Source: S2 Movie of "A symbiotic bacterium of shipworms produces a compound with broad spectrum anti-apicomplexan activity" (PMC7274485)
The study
The authors test whether tartrolon E (trtE), a compound made by a symbiotic bacterium of shipworms, affects Toxoplasma gondii and related apicomplexan parasites. These parasites live and multiply inside host cells, within a compartment called the parasitophorous vacuole.

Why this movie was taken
It is the vehicle control for a companion movie of trtE-treated cultures. Human foreskin fibroblasts (HFF) were infected with T. gondii RH strain tachyzoites carrying GFP and luciferase. After 24 h of infection, DMSO was added, at a dilution equivalent to that used for 24 nM trtE; no trtE is present. The single panel is greyscale transmitted light (the methods say phase contrast); no fluorescence is shown. Imaging began one hour after DMSO was added, with one image every 5 min. The printed clock runs from 00:00 to 18:00, read as hours:minutes because 217 frames at 5 min span 18 h; the methods state 12 h. No scale bar is visible and no scale is given.

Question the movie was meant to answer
How do the parasites and the infected host cells look and change over time when only the vehicle is added?

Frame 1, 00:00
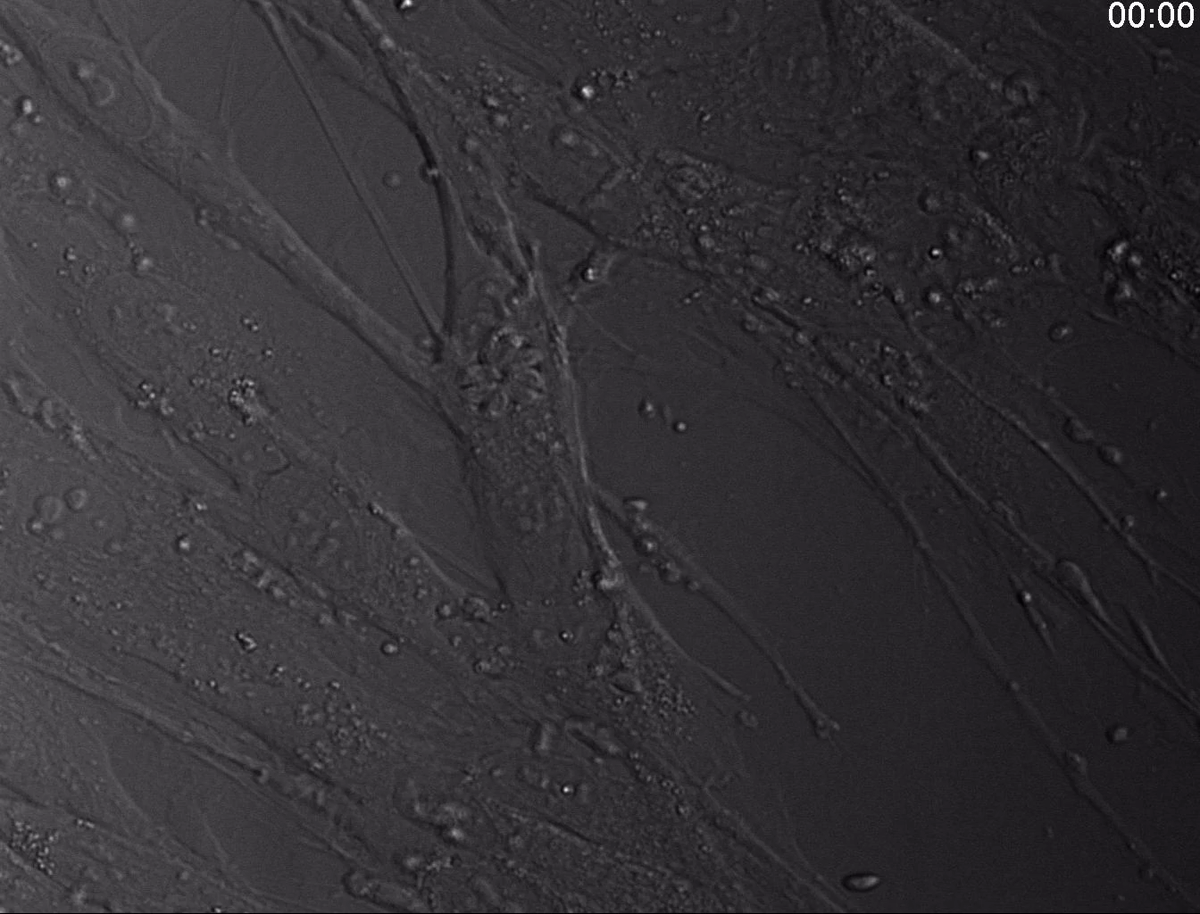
The fibroblast near the centre is carrying a healthy-looking brood of *Toxoplasma*: slim tachyzoites radiate like petals from a common centre, the rosette that forms when daughters of successive divisions stay joined at their basal ends inside one parasitophorous vacuole. I count roughly eight or more, though they overlap. That would fit three or four doublings in the 25 h since infection, given the 6–8 h cycle known for RH.

From other work, a tachyzoite invades by gliding motility, wrapping itself in host plasma membrane to make the vacuole. There it draws host nutrients and builds two daughters inside each mother (endodyogeny). Eventually calcium signalling switches on secretion and motility, and the parasites break out, usually killing the host, and invade neighbours. DMSO alone should leave this cycle intact, so this movie sets the baseline for growth, egress and host survival against which trtE is judged.

The infected host is still spread and attached, with long processes and granular cytoplasm below the vacuole, so it is tolerating its load. Neighbouring fibroblasts are also elongated, with gaps between them. Small oval or round bodies lie on and between cells; some may be extracellular parasites, but without the GFP channel I cannot separate them from debris or host vesicles.

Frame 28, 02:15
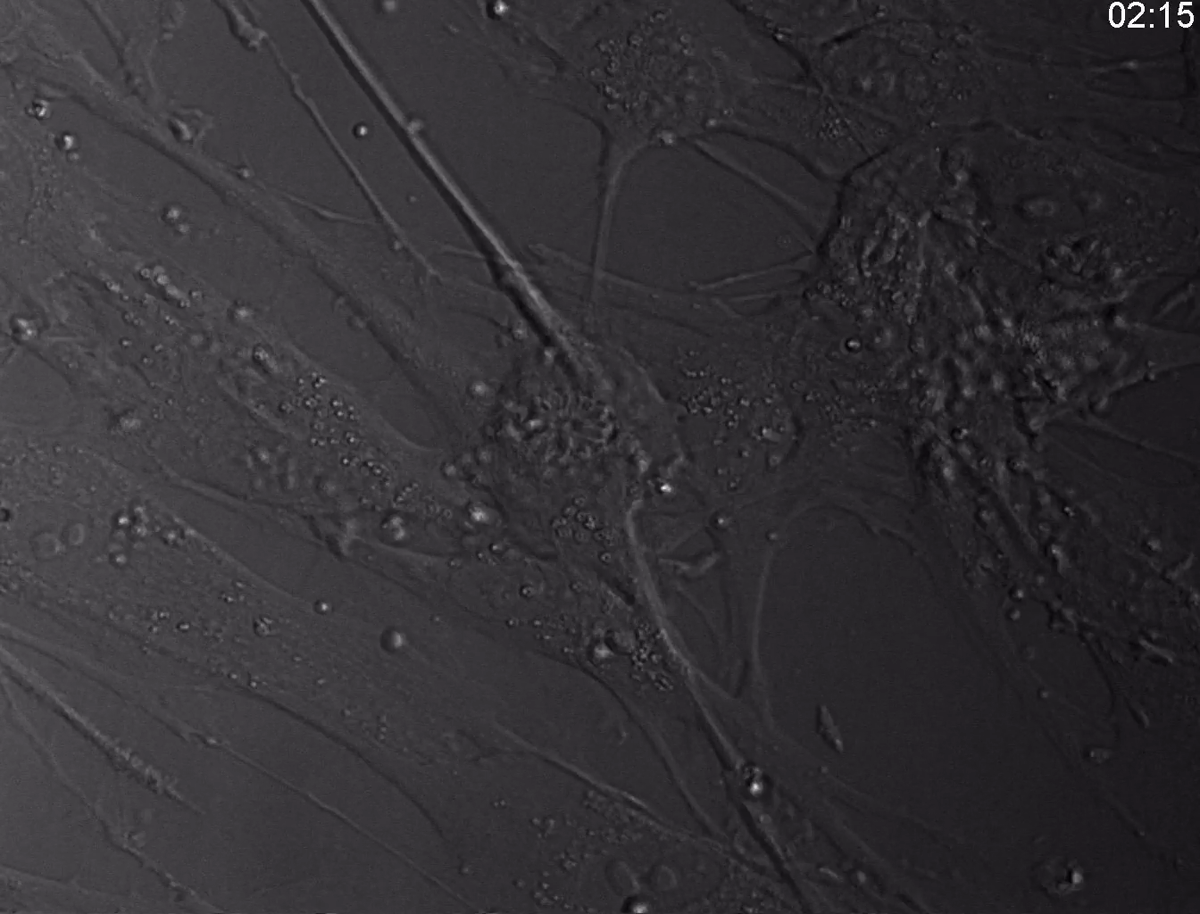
The central brood is finishing a round of endodyogeny. About ten broad petals ring the rosette until 00:45; by 01:00–01:10 there are nearly twice as many, each about half as wide, around the same shared centre. That is how daughters look as they separate from their mothers but stay joined at their basal ends, and it happens over roughly 15 minutes in the whole brood together, so division is synchronous. Overlap hides some parasites, so I would not give an exact count. By 02:15 the rosette is slightly broader and still grouped, with no sign of egress.

Fibroblasts above the rosette are dividing. One rounds by 00:35 and constricts at 00:45; another is a tailed ball at 01:20–01:30, becomes two equal balls joined at a waist at 01:35, and both halves have re-spread by 01:50. Mitotic rounding, cytokinesis and re-adhesion would do this. A smaller granular cell beside them behaves differently: it pulls into a ball on a long tail by 00:40, stays contracted for more than an hour and relaxes slowly without splitting, so it probably lost adhesion without dividing. Around it, cells draw into a thick, crumpled mass trailing thin processes, with further clusters of slim, tachyzoite-like bodies inside. That contraction may reflect parasite load or ordinary migration; it is not proof of lysis.

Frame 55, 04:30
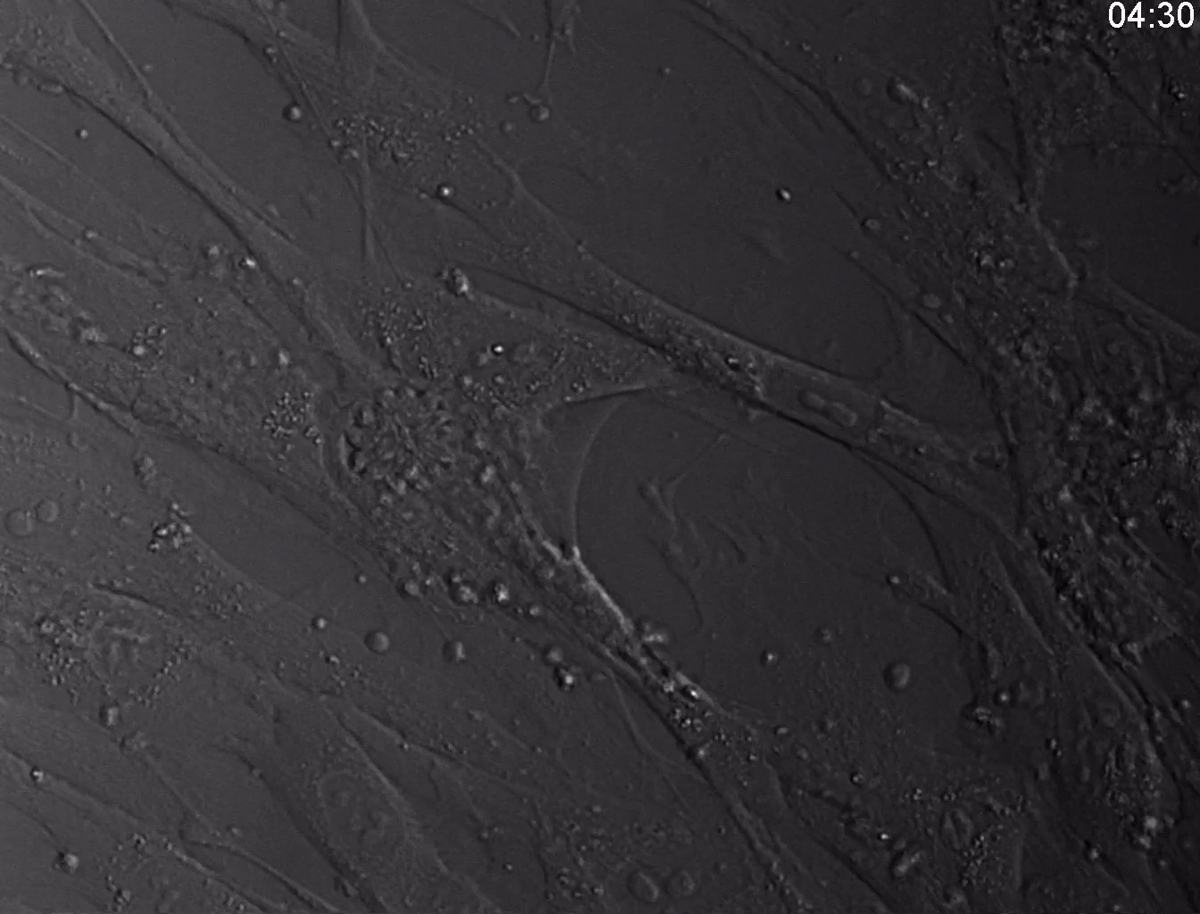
The brood keeps its vacuole intact while its host fibroblast remodels around it. The tachyzoites look plumper and more bead-like around 03:45, then radiate from a shared centre again by 04:30. The rosette is about as wide as at 02:15, so I see no clear further doubling, which suits a cycle of several hours. The host's upper process, or one lying over it, thins and is lost by 03:45, and the vacuole has shifted relative to neighbouring cells. The host is probably migrating and carrying its parasites along.

Neighbours keep dividing. Beside the mass to the right, a cell rounds by 02:55, becomes two equal balls joined at a waist at 03:15, blebs at 03:20 and has flattened by 03:45; a short bar crosses each half at 03:15, perhaps the separating chromosomes. A second cell becomes a smooth, tailed ball pressed against the vacuole by 04:00, splits into two small balls at 04:15, and both have re-spread by 04:30, one of them flattening beside the brood's host. Rounding, abrupt constriction and re-adhesion within about half an hour are what mitosis and cytokinesis look like here. No parasites scatter from the rosette, so neither episode is egress, and a vacuole next door is not disturbed by them.

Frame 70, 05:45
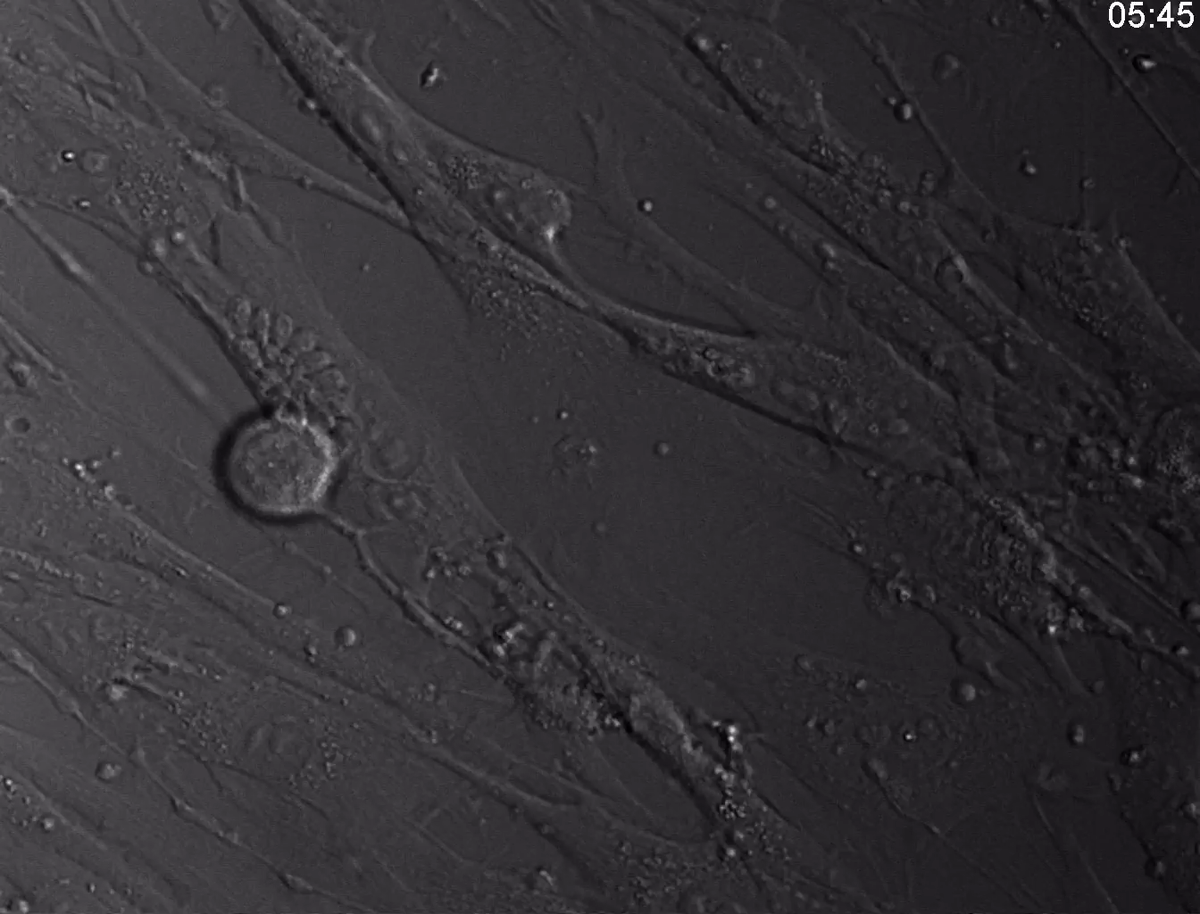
The tachyzoites are still growing as one intact brood, now moulded by a host that is stretching into a spindle. As the fibroblast narrows between 04:55 and 05:30, the rosette goes from round to elongated along the host's axis, suggesting a pliable vacuole squeezed by host tension. Individual parasites become plumper and teardrop-shaped by 05:30–05:45, as expected of cells enlarging before another endodyogeny, though focus may contribute. Two pale ovals lie beside them at 05:30, with a thin curved line between them by 05:45. They are probably nuclei pushed aside by the vacuole: either this host has two, or a neighbour pressed against it supplies one.

A separate fibroblast flanks the vacuole, with its own nucleus and a compact cluster of granules. It thickens around 05:30, then rounds into a smooth ball by 05:45, anchored by long processes in line with its former axis. Rapid rounding with retained retraction fibres fits mitotic entry, as in the cells that divided at 01:35 and 04:15. It was spread beside the 04:10 ball, so it is a different cell. The ball partly overlies the rosette, but no parasites disperse, so this is not egress.

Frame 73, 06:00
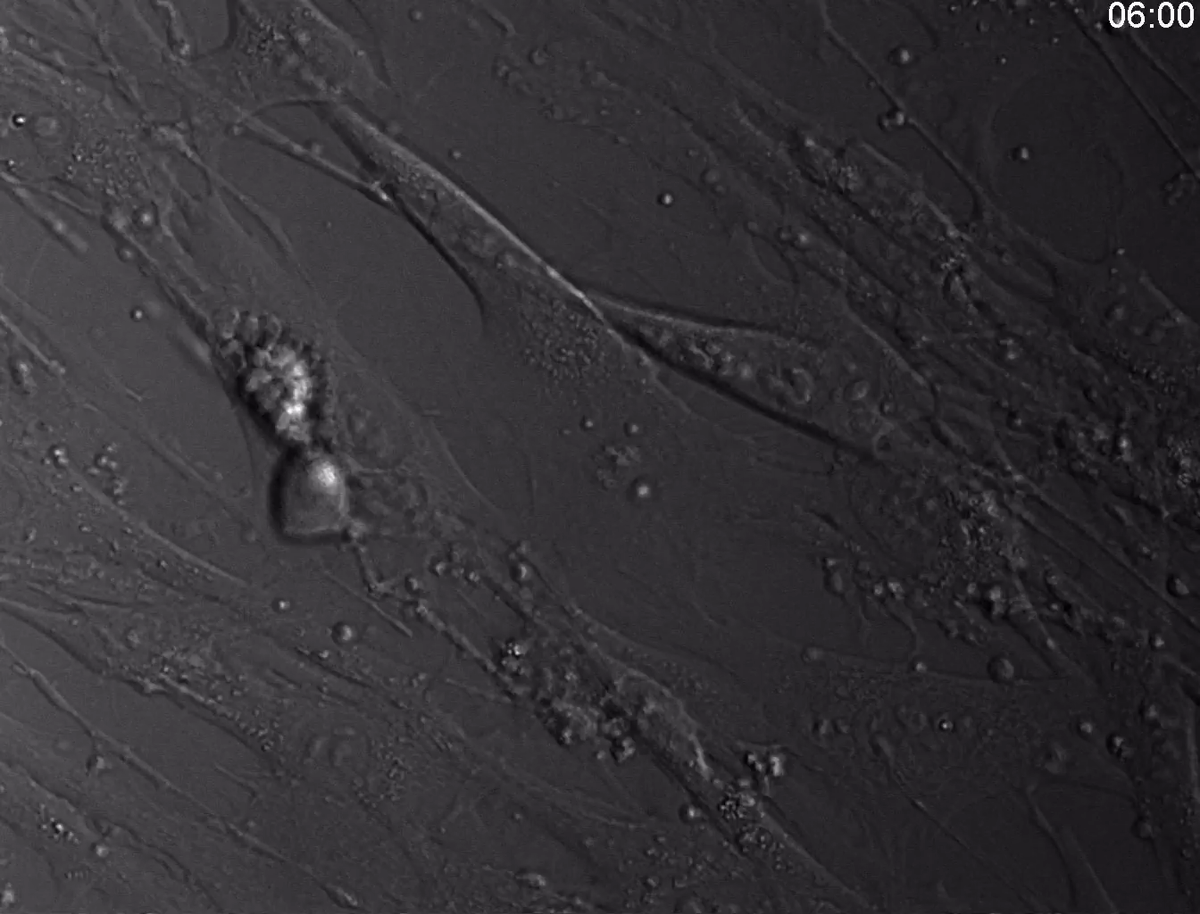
The rounded cell beside the vacuole is probably dividing. It stays a smooth, tethered ball until 05:55, then within five minutes becomes two bodies joined at a narrow waist: a smooth dome and a knobbly lobe lying over the rosette. Rounding followed by abrupt constriction fits anaphase and cytokinesis, when an actomyosin ring pinches the middle and the poles often bleb as cortical pressure is released. This strengthens the mitotic reading from 05:45, though without visible chromosomes, violent contraction or early death with blebbing remains possible.

The brood has probably not egressed. Its petals are clear at 05:55, and at 06:00 some still show around the knobbly lobe, with no parasites scattering, although the lobe hides the rest. A vacuole heaved up by host contraction could also look knobbly.

Above, a fibroblast's blunt end retracts along its neighbour over the whole interval, as a migrating cell's rear does when its adhesions release.

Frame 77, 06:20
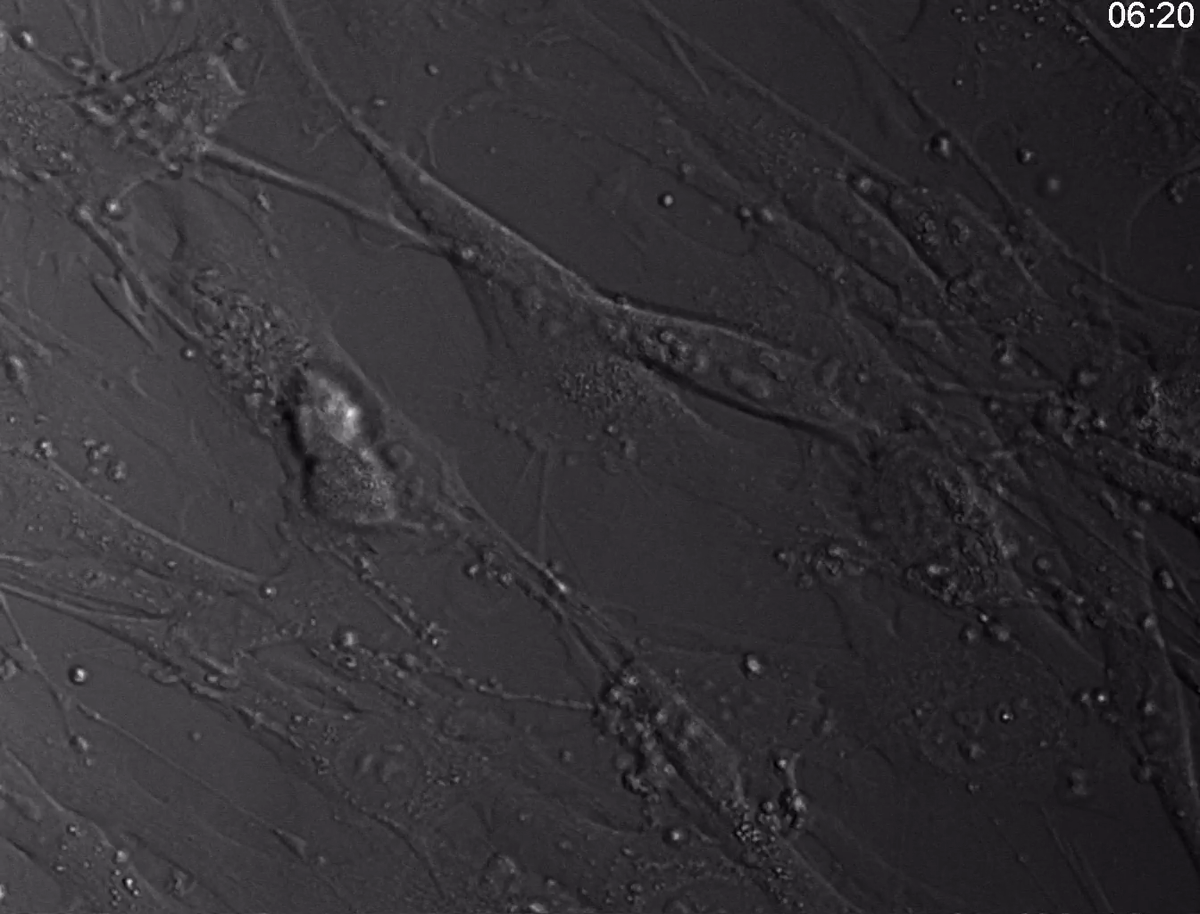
The divided cell is probably leaving mitosis, with its halves relaxing back onto the substrate one after the other. The waist is still tight at 06:10, when the knobbly lobe has become compact and the smooth one is a ball. By 06:20 the smooth half is low and granular, while the half nearer the brood is still raised and pressed broadly against it. Renewed adhesion as cortical tension falls would explain this, and re-spreading argues against early death. Because the halves still touch and the waist has broadened, a failed furrow remains possible.

The brood has stayed put and is probably dividing. As the raised half shrinks off it, a crowded patch of parasites reappears, still clustered. The plump teardrops of 05:55 are giving way to smaller, slimmer, more numerous bodies without clear petals between 06:10 and 06:20, as at 01:00 when daughters separated. That would be a second round about five hours after the first, although squeezing by the overlying cell could add to the crowding. No burst of parasites is visible.

Toward the crumpled mass, the intervening cell body thins into taut strands by 06:15–06:20, as expected when a fibroblast retracts while its attachments hold.

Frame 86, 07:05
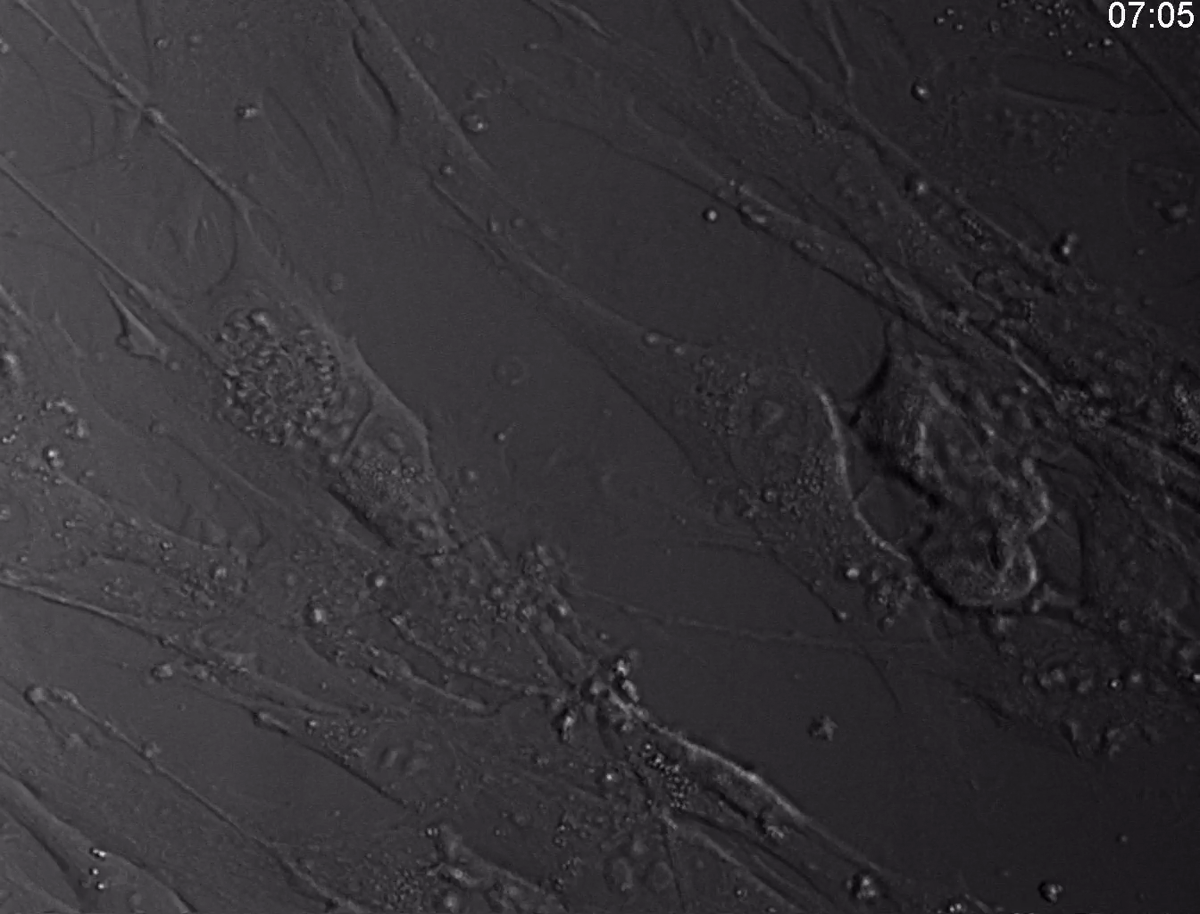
The fibroblast beside the brood has completed its division, which rules out death and makes a failed furrow unlikely. Its halves separate between 06:30 and 06:50, each flat and granular, and both slide away from the vacuole along the host. The brood's own host did not divide: the two pale ovals seen beside the vacuole before this division are still there at 07:05, on either side of the curved boundary. The host may have two nuclei, or a neighbour may lie against it.

The brood is intact, confirming that it did not egress. As the host flattens, it re-forms a broad, rounded cluster packed with many small bodies, more than the early rosette showed. Together with the slimming at 06:20, another round of endodyogeny is likely, though release from squeezing also exposes more parasites.

The crumpled mass contracts hard. Between 06:40 and 06:50 a long fibroblast process withdraws into it, and two thick, rounded lobes appear; the lower one rounds up, then is pinched and folded at 07:05. Actomyosin contraction after adhesion loss fits, the lower cell may be dividing, and early lysis is possible. No parasites visibly scatter. Alongside, a flat fibroblast advances, its nucleus now visible, apparently crawling into the vacated space.

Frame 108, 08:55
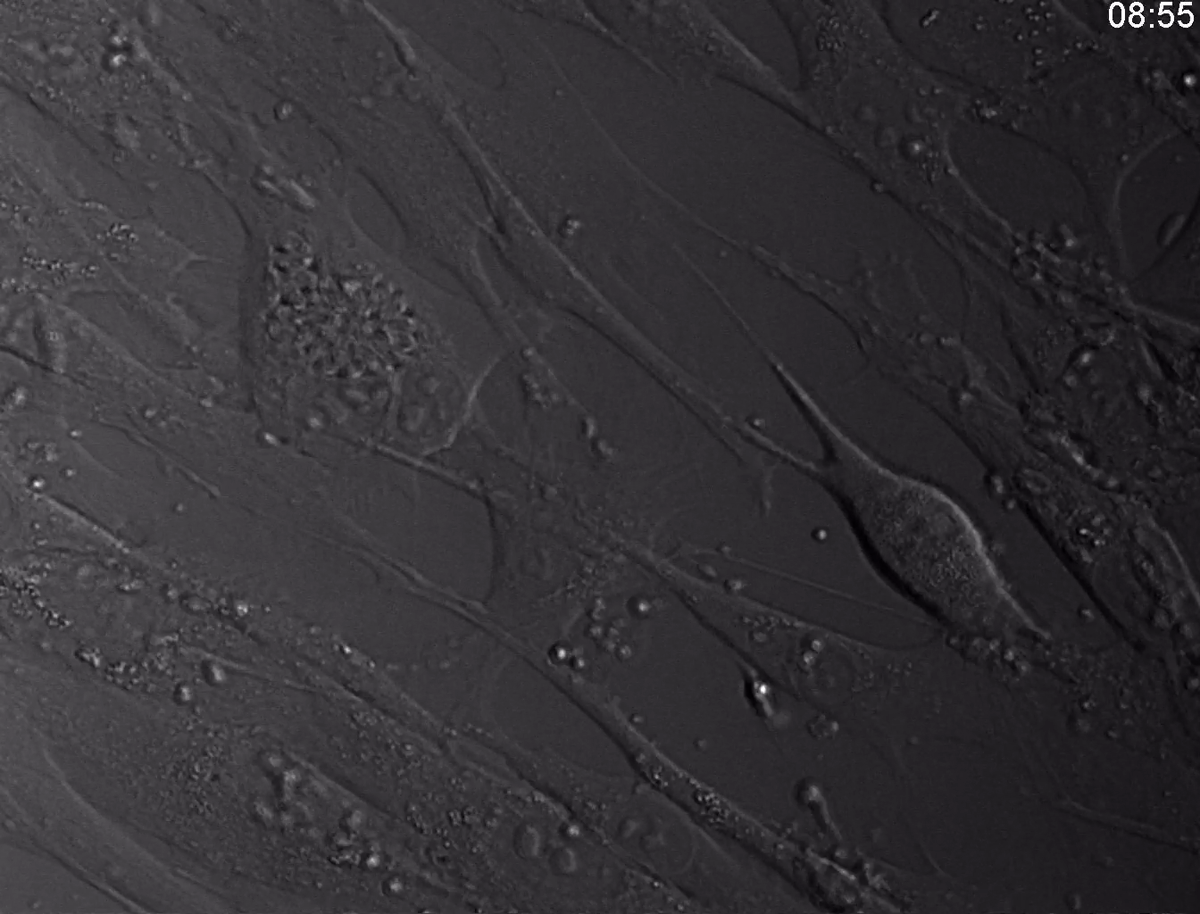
The brood is still enlarging inside one host and has not egressed, about 34 h after infection. Its crowded, rounded cluster at 07:05 becomes broader and more irregular by 08:55, with plump, distinct tachyzoites arranged in several small petal groups instead of around one centre. Growth of the new daughters, with basal connections lost or rearranged after repeated endodyogeny, would produce this. A flatter host also spreads the parasites out, so I would not count a further doubling. The host remains attached, its cytoplasm now drawn into a broad, angular shape around the vacuole, with a nucleus on either side of the thin boundary beside it. The granule-laden cell that overlay its lower end crawls clear by 07:40, as a separate daughter of the 06:00 division would.

The crumpled mass flattens by 07:25, and spread cells fill its place. That makes the early lysis I considered at 07:05 unlikely and favours reversible contraction or a division, although cells could also have moved over it.

The flat fibroblast beside it stays low, its granules visible, until 08:35, then by 08:55 appears as a thick, smooth spindle with tapering processes. Cortical contraction, with adhesions lost along its sides but held at its tips, would do this. It may be entering mitosis, but it has not rounded.

